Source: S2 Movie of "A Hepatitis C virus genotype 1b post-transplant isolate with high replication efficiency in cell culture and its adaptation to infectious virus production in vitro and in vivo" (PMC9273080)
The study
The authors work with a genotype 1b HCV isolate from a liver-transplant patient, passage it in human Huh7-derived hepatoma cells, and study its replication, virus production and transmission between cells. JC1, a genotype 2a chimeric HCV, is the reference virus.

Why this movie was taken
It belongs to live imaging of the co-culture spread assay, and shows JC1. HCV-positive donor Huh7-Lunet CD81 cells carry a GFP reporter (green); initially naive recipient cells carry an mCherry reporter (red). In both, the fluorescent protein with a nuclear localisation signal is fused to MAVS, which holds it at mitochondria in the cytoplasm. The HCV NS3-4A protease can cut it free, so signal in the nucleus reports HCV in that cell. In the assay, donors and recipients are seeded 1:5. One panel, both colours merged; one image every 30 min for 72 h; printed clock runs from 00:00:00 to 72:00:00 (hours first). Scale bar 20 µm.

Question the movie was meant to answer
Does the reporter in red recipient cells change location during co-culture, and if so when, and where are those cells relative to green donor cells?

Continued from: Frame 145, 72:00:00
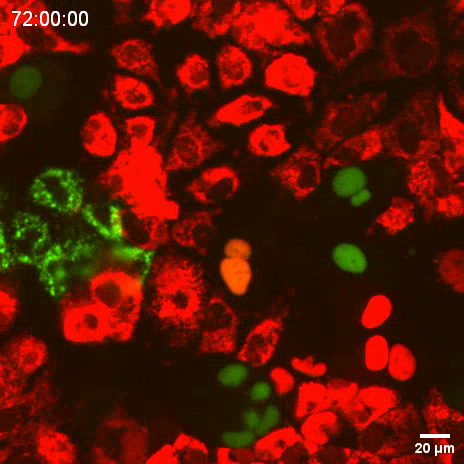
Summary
The reporter turns HCV protease activity into a change of location. MAVS holds the fluorescent protein on mitochondria until NS3-4A, made from translated viral RNA, frees it for nuclear import, as similar reporters do in HCV-infected Huh7 cells (PMC4654527). Most donors show nuclear GFP from the start, while recipients keep mitochondrial mCherry through about 20 h. Two recipients then convert, detectably from about 21–22 h and 30 h; the first fills over about five hours. A third lineage starts near 51 h and is filled by 54:30 in one sister and 56:30 in the other. Such delays are expected if entry, translation and protease build-up must come first, so infection time itself is unseen. Converted cells then divide: mCherry disperses, probably when the nuclear envelope opens, and returns to the new nuclei (32–33:30 and 37–39 h). Infected donors divide too, sometimes abnormally. Uncleaved recipients divide repeatedly with dark nuclei, so mitosis alone does not release the reporter. Near 57 h, a donor and a recipient probably fuse, leaving two nuclei with both reporters through 72 h. A recipient at the lower edge may begin converting from about 69 h.

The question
Yes, mCherry moves from mitochondria to the nucleus, but in few recipients: three lineages, from about 21–22, 30 and 51 h, excluding the probable fusion and the late candidate. The frames at 26:30, 36:30, 55:00 and 63:00 show the filled nuclei. At onset they lay roughly 50–80 µm from the nearest visible GFP nucleus, centre to centre. Yet each lineage had been close earlier: the first one's apparent mother divided almost against a donor nucleus at 4 h, the second cell touched a rounded donor at 20 h, and the third one's parent had cytoplasm within about 10 µm of a donor nucleus at 43–48 h. Other recipients just as close stayed negative. The movie answers clearly whether relocation occurs, and dates detectable cleavage fairly well. Location fits earlier contact followed by movement apart, but does not prove it: membranes are unlabelled, donors lie outside the field, and free virus is not excluded.

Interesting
1. *Probable donor-recipient fusion.* From 56:30, GFP leaves a donor nucleus and fills what is apparently the recipient's, about 45 µm away. About four fifths of the donor nucleus's signal is recovered in two mixed nuclei by 59:30, as mitochondrial mCherry disappears. Pre-existing NS3-4A could cleave recipient MAVS without new infection, giving false positives. Fairly confident; engulfment remains possible. Test with membrane dyes, uninfected donors and entry-blocking antibodies.

2. *Infection carried through division.* Converted recipients yield positive daughters, and sisters in the third lineage convert about two hours apart. Division could expand infection without new transmission, and unequal inheritance of viral RNA could cause the lag. Confident about positive daughters, less so about inheritance. Test by lineage tracking with live viral RNA or NS5A labelling, with and without cell-cycle arrest.

3. *Donors that keep mitochondrial GFP.* These divide repeatedly beside recipients, and their network looks punctate at 72 h. They may be uninfected, cured or poorly replicating; the punctate look may be mitochondrial fragmentation or a focus change. Confident of persistence, unsure of cause. Test by staining NS3 and viral RNA after imaging, with a mitochondrial dye.

